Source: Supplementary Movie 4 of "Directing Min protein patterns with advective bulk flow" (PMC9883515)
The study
The authors combine simulations and experiments to ask how flow of the bulk solution affects the surface patterns formed by the E. coli proteins MinD and MinE. Purified, fluorescently labelled proteins with ATP are placed in flow channels about 200 µm high, coated with a supported lipid bilayer. There are no cells.

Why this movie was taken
It is an example of one protein mixture, wild-type MinE to MinD at an initial ratio of 2 (1 µM MinD; ratio corrected to 1.3 for protein loss), filmed at successive flow rates. MinD-Cy3 is magenta and MinE-Cy5 is green. After a title card, the listed conditions are: no flow, then average flow of 0.21, 0.42 and 0.63 mm/s, always left to right. Each flow rate was applied for at least 15 min before recording, so the recordings are not continuous. Spinning disk microscopy, 20x objective, adjacent fields stitched together; one frame per 15 s. A clock is printed at the top; it is not stated whether it restarts for each condition. Scale bar 100 µm.

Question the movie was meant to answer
Does bulk flow change the shape, orientation, direction or speed of the Min patterns on the membrane at this protein ratio, and does the flow rate matter?

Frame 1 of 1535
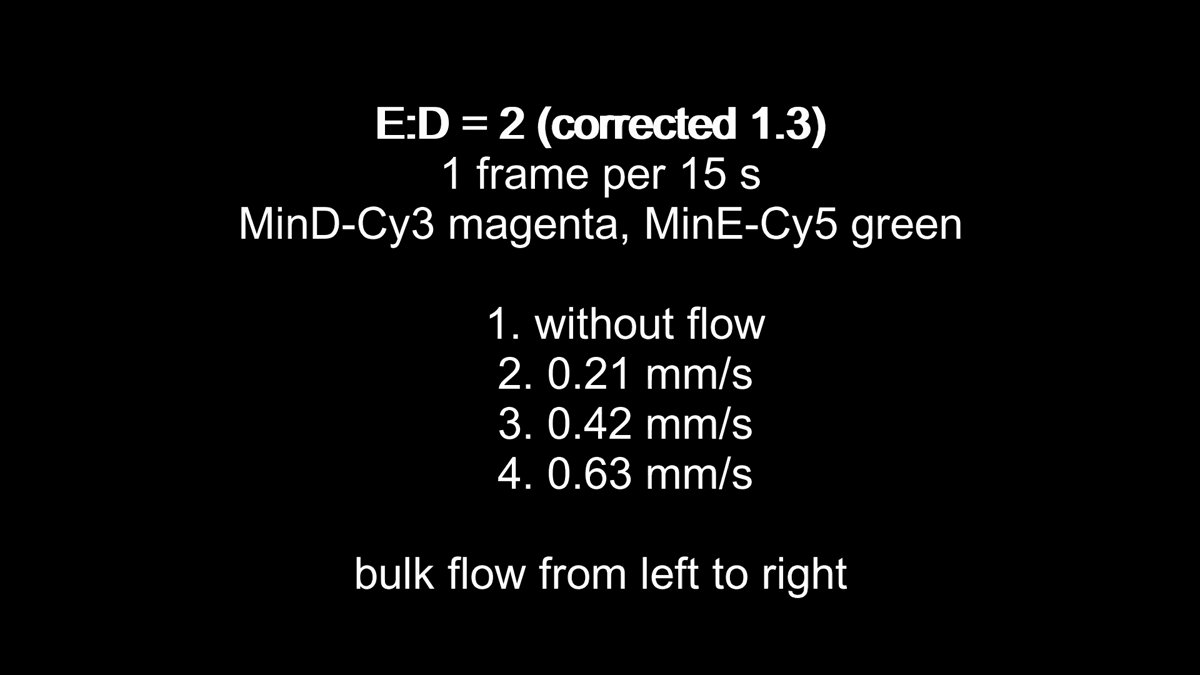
MinD and MinE form a reaction-diffusion system in which MinD, an ATPase, binds ATP, dimerises and inserts into the lipid bilayer, then recruits more MinD and also MinE. MinE stimulates ATP hydrolysis and so releases MinD into solution, where it must exchange ADP for ATP before it can bind again. In E. coli this cycle drives pole-to-pole oscillations that help place the division site at midcell; on flat bilayers in other work, it produces travelling waves, spirals or standing patterns, with MinE typically concentrated toward the rear of each MinD band.

Here the proteins cycle between a bilayer and a solution layer about 200 µm deep. Flow acts mainly on the dissolved pool, so it should carry released MinD and MinE downstream before they rebind. Whether that pulls waves downstream, drives them upstream or leaves them unaffected probably depends on which protein's displacement matters more, and therefore on the MinE:MinD ratio, listed here as 2 initially and 1.3 after correction for losses. The no-flow recording is the reference for three increasing flow rates.

The membrane is not yet visible: this frame is only the title card, so it says nothing about whether the proteins have already formed a pattern.

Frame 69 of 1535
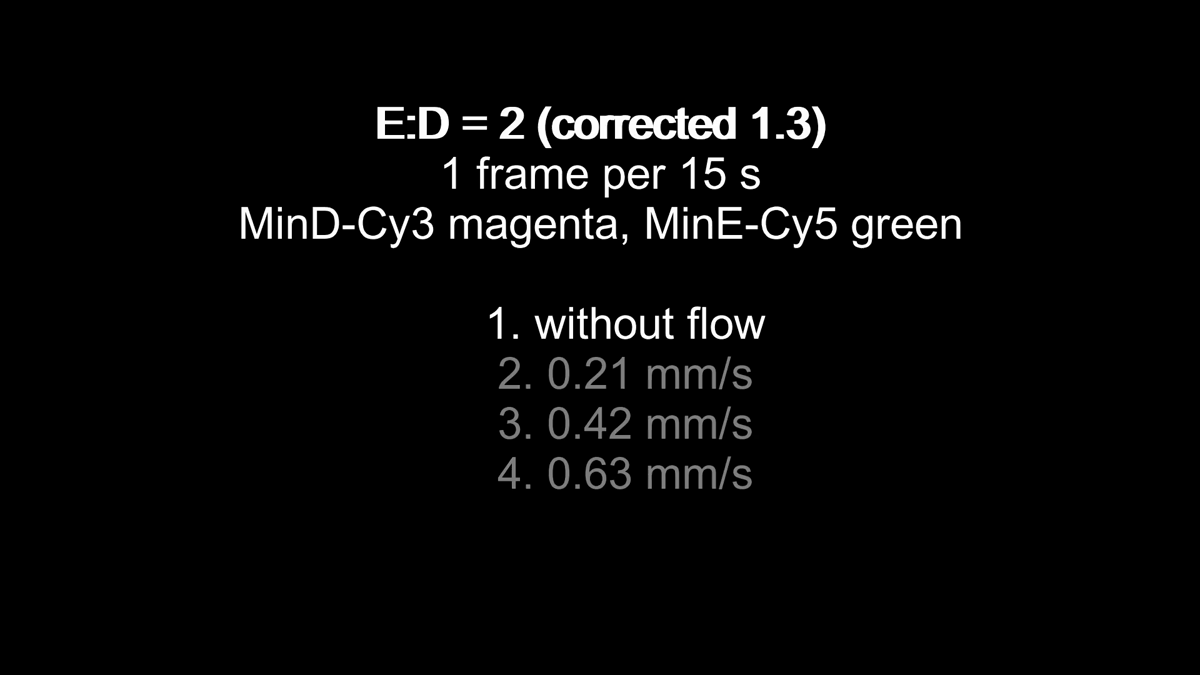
The Min proteins are still out of view: this card only announces that the no-flow recording comes next, so nothing yet shows how MinD and MinE are arranged on the bilayer.

Without flow, MinD and MinE released from the membrane should move through the solution by diffusion alone, with no preferred direction along the channel. Any waves should therefore take their direction from chance, from where they started or from collisions with neighbouring waves, rather than from the channel axis. If the bands already share a direction in this reference, a common orientation under flow could not simply be credited to flow; residual flow or the history of the sample would have to be considered. Wave direction, band spacing, speed and the order of MinD and MinE within each band are the features to compare once the membrane appears.

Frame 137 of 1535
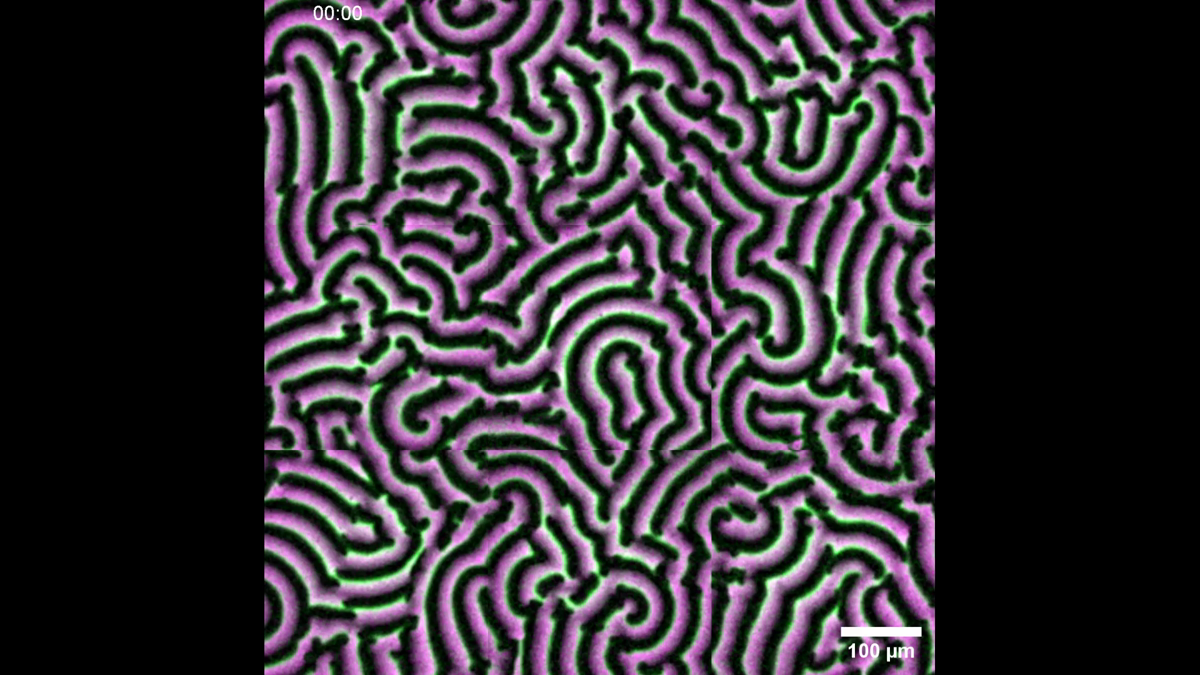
MinD and MinE have already organised the membrane into a dense maze of bands, with curled, spiral-like ends, as the no-flow recording starts at 00:00. Neighbouring bands are roughly 40 µm apart, separated by dark strips where little of either protein is bound. Most bands are asymmetric: MinD builds up gradually from one side, while MinE is enriched at the sharp opposite edge. This fits MinD binding and recruiting more MinD at the front, then MinE accumulating until hydrolysis strips both proteins off at the rear. The dark strip is probably a recovery zone, where released MinD must reload ATP before rebinding.

That polarity suggests travelling waves, but one time point cannot show movement. Bands lie in many orientations, curving and breaking where differently directed domains meet, as expected without a directional cue. Straight breaks at the tile borders come from stitching, not the proteins.

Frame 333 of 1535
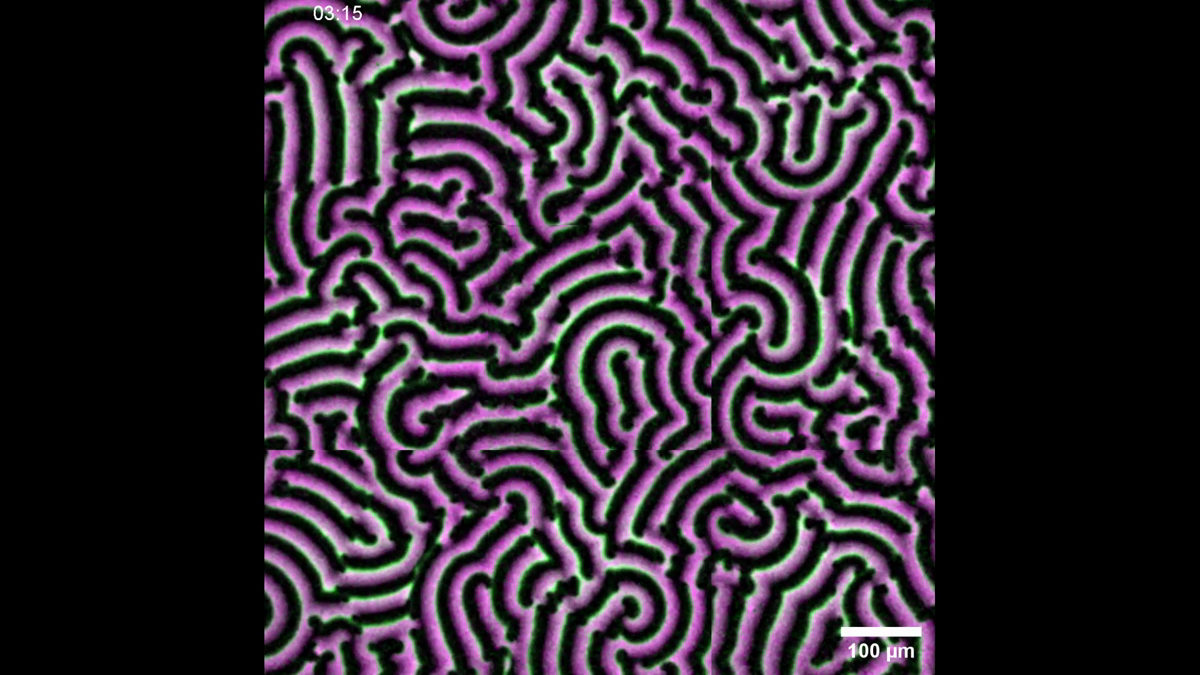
MinD and MinE keep turning over on the membrane, and the bands now show themselves to be moving waves: each site binds MinD, gains MinE and is cleared about every 80 s, so roughly two and a half waves pass in 3 min 15 s. Successive frames lie well within one cycle, and MinE always follows MinD, peaking some 6 s later, so the waves advance with their MinD side leading, at about 0.45 µm/s. MinD is therefore rebinding ahead of the MinE-rich edge that strips it off behind, and proteins are replaced while the pattern survives.

The larger arrangement stays put. The same hooks, nested arches and seams persist, and free band ends turn about nearly fixed points, so each domain keeps feeding waves through a fixed local layout. Bands break and rejoin mainly at the seams, as expected where differently directed waves meet and neither finds recovered membrane ahead.

Waves run upstream and downstream in similar proportions, supporting the idea that, without flow, local history sets direction. MinE's edge looks fainter relative to MinD after the start, but Cy5 bleaching could explain that.

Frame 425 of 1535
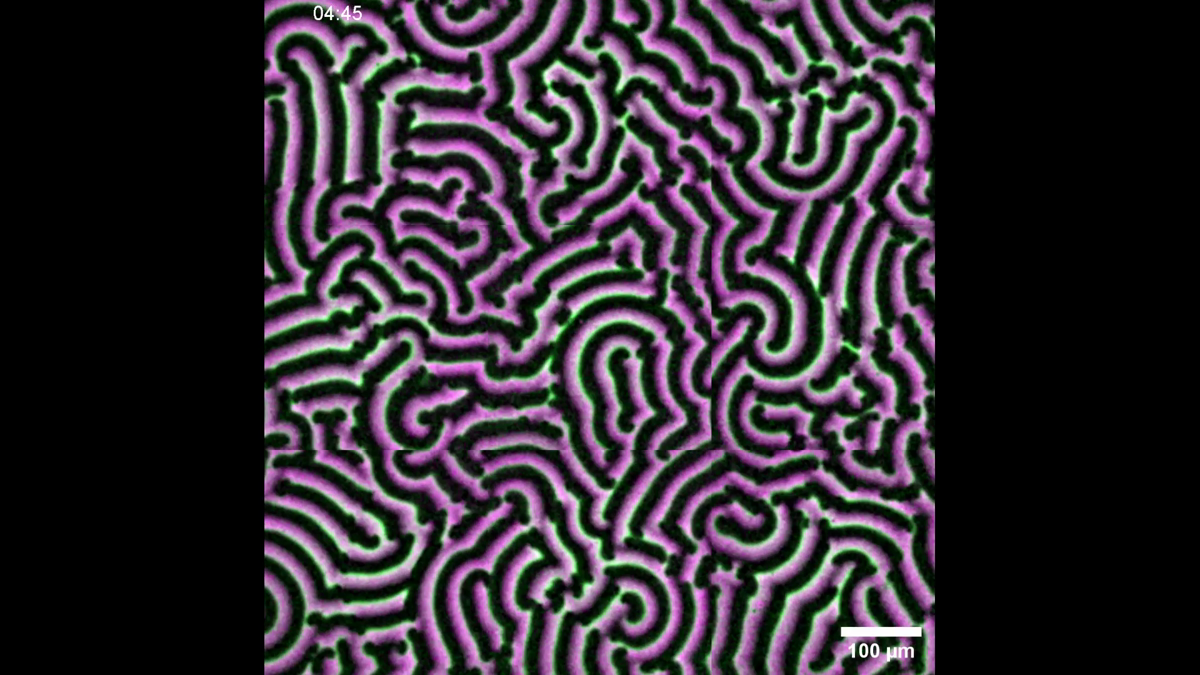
The Min system holds a dynamic steady state without flow. These 90 s cover just over one 80 s cycle, so each membrane site binds and loses MinD and MinE about once, yet the same spirals, nested arches and straight-band patches stay in place. The spiral cores probably help to maintain this order: a free band end keeps curling into membrane that has recovered enough for MinD to bind, renewing the waves around it. These turning points stay within a few micrometres of where they began. Most rearrangement is confined to short fragments and hooked ends at the seams, which bend, join and separate without spreading into neighbouring domains. There, incoming bands probably meet membrane just cleared by another wave.

MinE still marks a sharp edge on most bands and shows no clear further fading. Bleaching may have contributed earlier, but nothing here suggests progressive loss of MinE from the cycle. Spacing, speed near 0.45 µm/s and mixed directions also persist, so this reference shows no drift toward the channel axis that could later be mistaken for a flow response.

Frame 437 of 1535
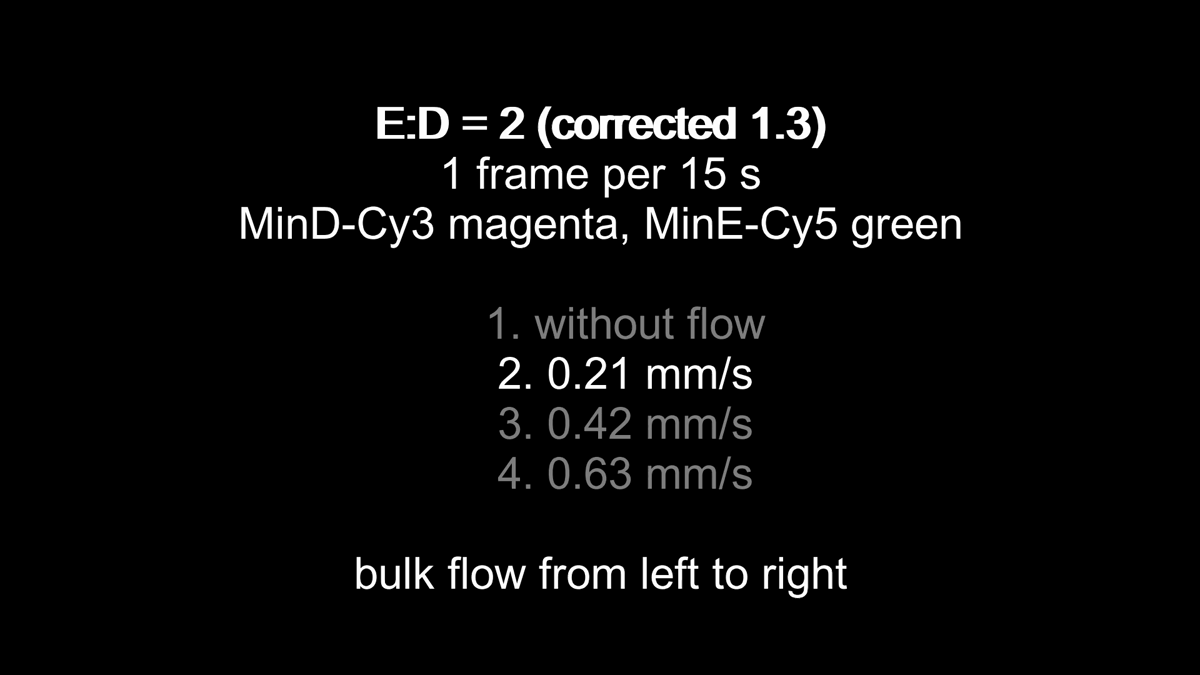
The Min proteins are out of view again. The no-flow reference ended at 04:45 with its mixed orientations intact, and this card introduces 0.21 mm/s flow, so it shows no response yet.

Even this lowest flow should matter for the dissolved proteins. The solution is nearly still at the bilayer, but in a 200 µm channel it should move at roughly 60 µm/s only 10 µm above it. A released protein that diffuses about that high could therefore land tens of micrometres downstream, comparable to the spacing between bands. Membrane-bound MinD and MinE should be much less directly affected. Released MinD must also reload ATP before rebinding, whereas MinE needs only membrane-bound MinD, so flow could offset the two pools differently.

Because flow runs for at least 15 min before recording, the next view will show an adapted pattern rather than the onset. Individual spirals and domains cannot be traced across the gap; orientation and MinD–MinE order can be compared.

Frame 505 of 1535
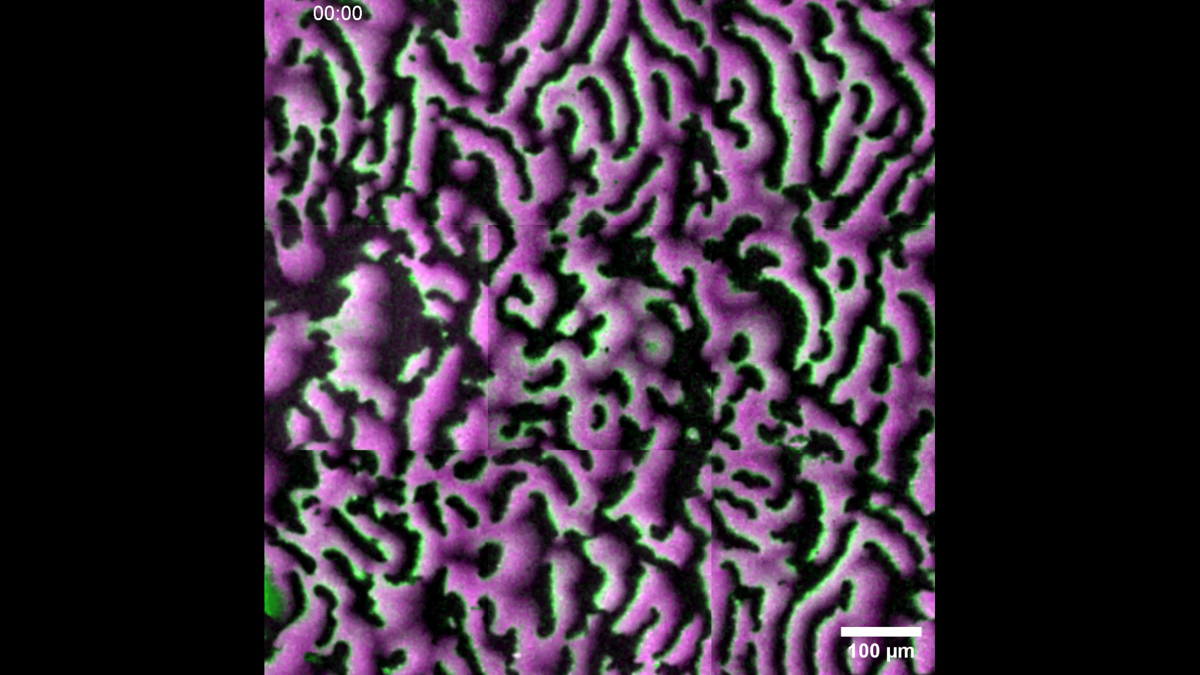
After at least 15 min at 0.21 mm/s, the Min system is still cycling into bands, but many now share a polarity along the flow. In much of the field, and most clearly among the isolated patches on the upstream side, MinE forms a sharp upstream edge while MinD thins gradually downstream. If MinE marks the rear, as before, these waves should be heading downstream. One time point cannot confirm that, and the clock has restarted at 00:00.

Perhaps flow carries released MinD toward the downstream front, where it reloads ATP and rebinds, while MinE keeps clearing the rear. Alignment is incomplete: hooked ends, oblique bands and a ring with MinE at its centre survive, so local wave sources can still resist the bias. MinD-rich areas also look broader than without flow, except around the sparsely covered upstream patch, where local membrane differences could contribute.

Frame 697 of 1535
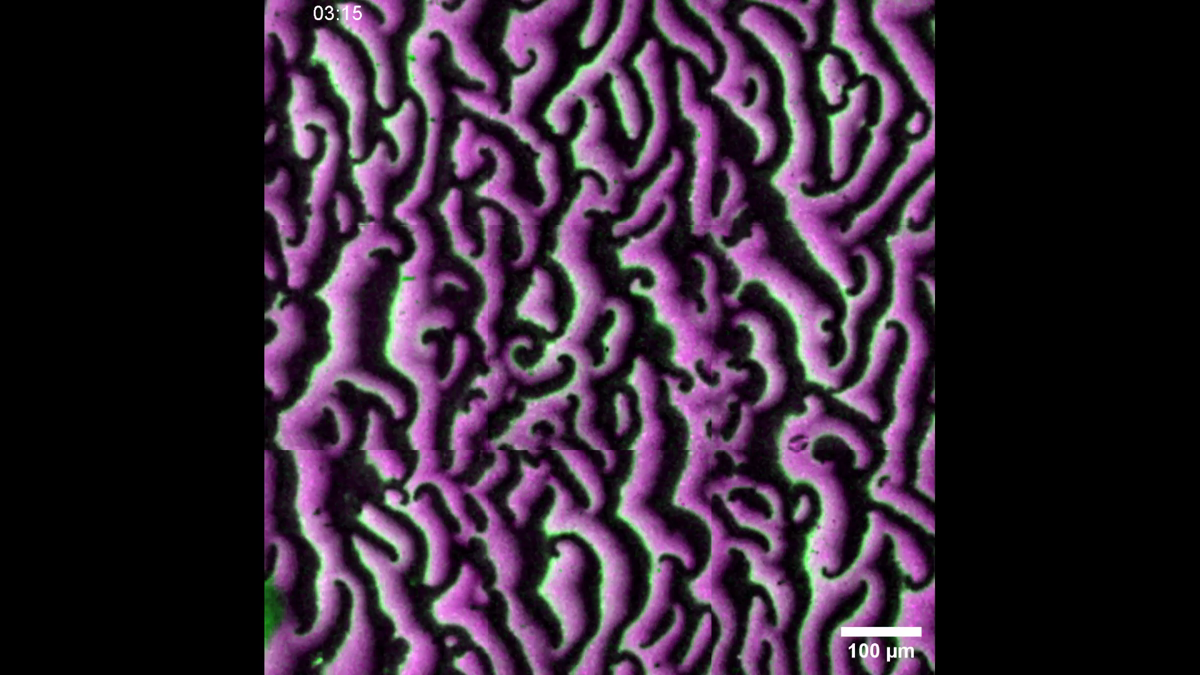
Flow now has a direction the membrane follows: most Min bands are travelling downstream, with MinE at the trailing upstream edge. A broad, isolated band near the upstream side is fast, its MinE edge advancing at roughly 0.8–0.9 µm/s; after about 2 min the next band follows the same path. Bands elsewhere are slower, typically near 0.6 µm/s. MinD probably rebinds ahead from protein carried downstream, while MinE clears the rear.

Midfield, the ringed site acts as a local wave source. MinE clears its centre, the hole widens, and MinD returns as a faint spot at 01:45 and grows into a new patch. MinE opens a hole in the centre of that patch at 02:45, so the source fires again about 150 s after the first clearing. Both times the thin upstream arc is lost first, probably pinched between the hole and a cleared zone approaching from upstream, while the downstream side persists.

Fragments have joined into longer bands, mostly crossing the flow axis, and free band ends have become fewer, though hooks remain. So the pattern was not fully adapted at 00:00 as I had expected, and bands now fill the sparse upstream patch, arguing against a lasting membrane defect there.

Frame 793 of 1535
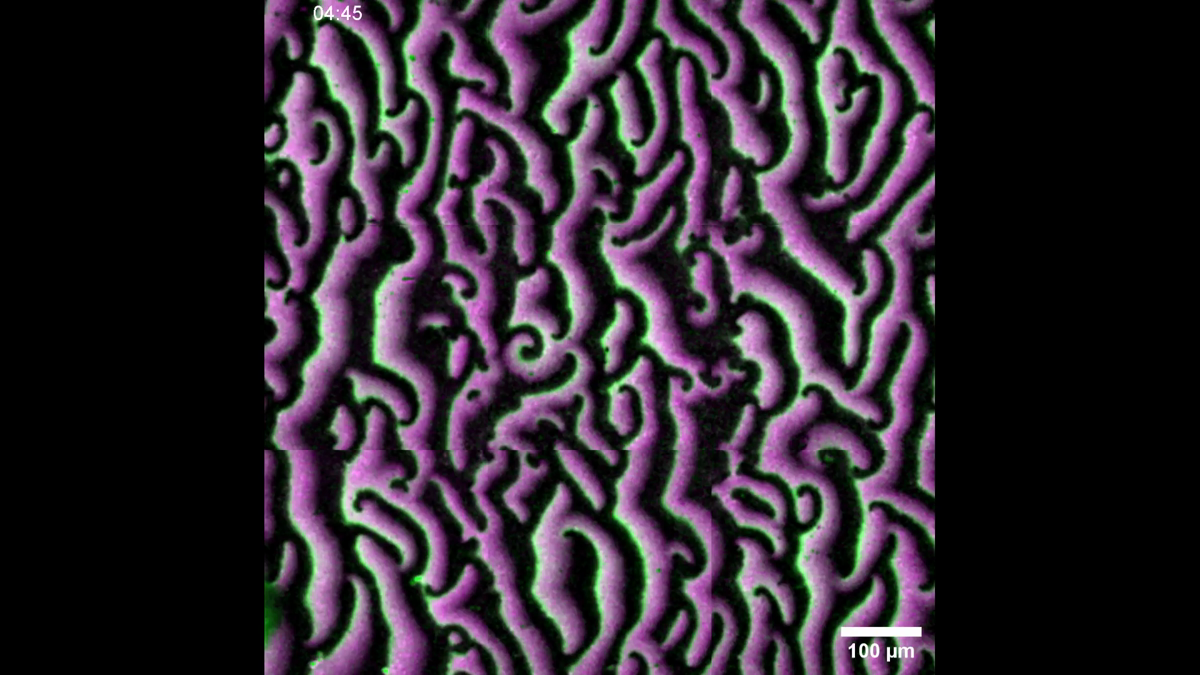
Flow keeps the Min waves running downstream, and they now repeat in a regular cycle. MinE's sharp upstream edge advances at about 0.5–0.6 µm/s in most intact bands, roughly 50 µm in 90 s. That is close to one band spacing there, so each band ends up almost where its predecessor began: MinD rebinds and is stripped off again about every 100 s, somewhat slower than the 80 s cycle without flow. Speed is slightly higher than without flow because the bands are more widely spaced. The bands move far more slowly than the bulk flow, as expected if they advance by binding and release rather than being dragged.

Midfield, a broad MinD-rich area breaks up as MinE-edged notches widen and merge, clearing most of it by about 04:15. A longer band moves in from upstream, probably using membrane that has recovered, while remnants downstream become crescents with MinE behind them. A nearby spiral keeps its place, so its core resists the bias while the outer waves follow it. Hooks and oblique bands persist, so alignment remains partial.

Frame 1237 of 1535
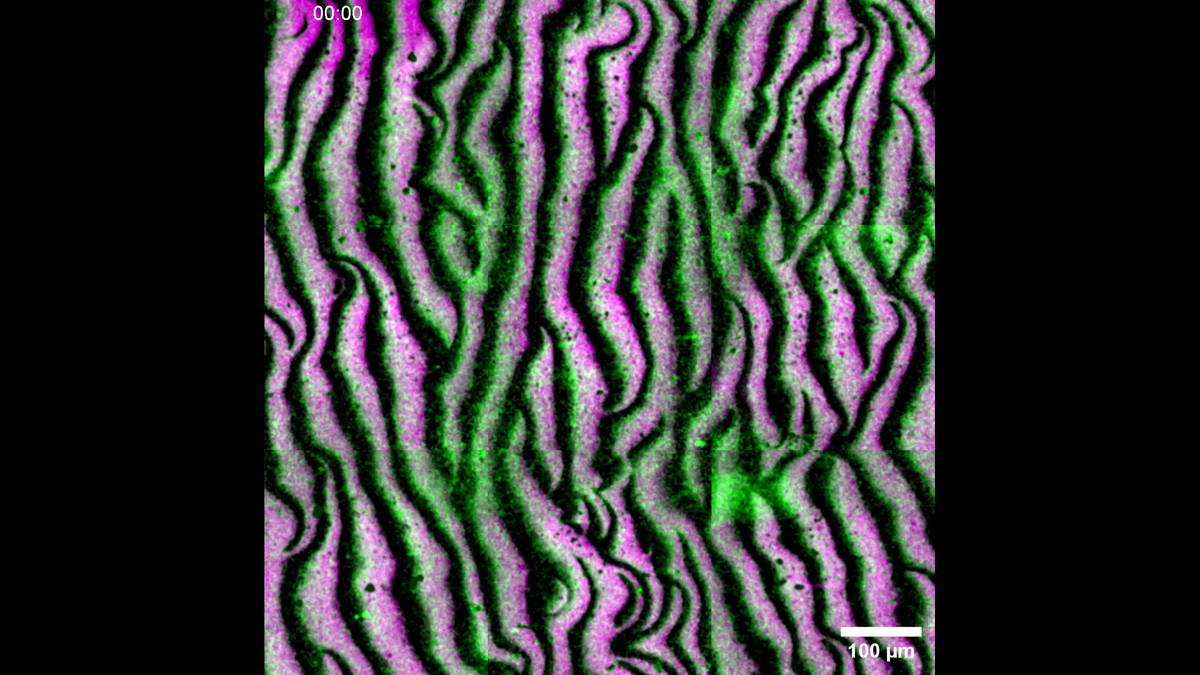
Doubling the flow to 0.42 mm/s made the Min system both more ordered and much slower. In that recording long bands cross the flow axis, nearly all waves run downstream, and free band ends or spiral cores are less than a third as dense as at 0.21 mm/s. Spacing stays near 54 µm, yet each site now cycles only about every 240 s, so waves advance at about 0.23 µm/s, less than half their previous speed. MinD fills quickly at the downstream front and stays bound longer, while MinE builds up slowly behind it, now lagging MinD by roughly half a minute instead of about 7 s. Slower MinE accumulation would probably delay the hydrolysis that clears each band, lengthening the cycle. Flow may dilute or carry away MinE released near the membrane; protein loss with time is an alternative.

The 0.63 mm/s recording then opens with similar order and spacing, so most of the alignment was already reached at 0.42 mm/s. Hooks and nested arcs survive mainly in a disordered seam. MinE's narrow rim has become a diffuse zone along many bands' upstream flanks, though a noisier signal may blur it. The broad course of many bands resembles the previous recording, and some small dark spots recur at the same sites, as fixed membrane defects would. One still moment cannot yet give direction or speed at this flow.

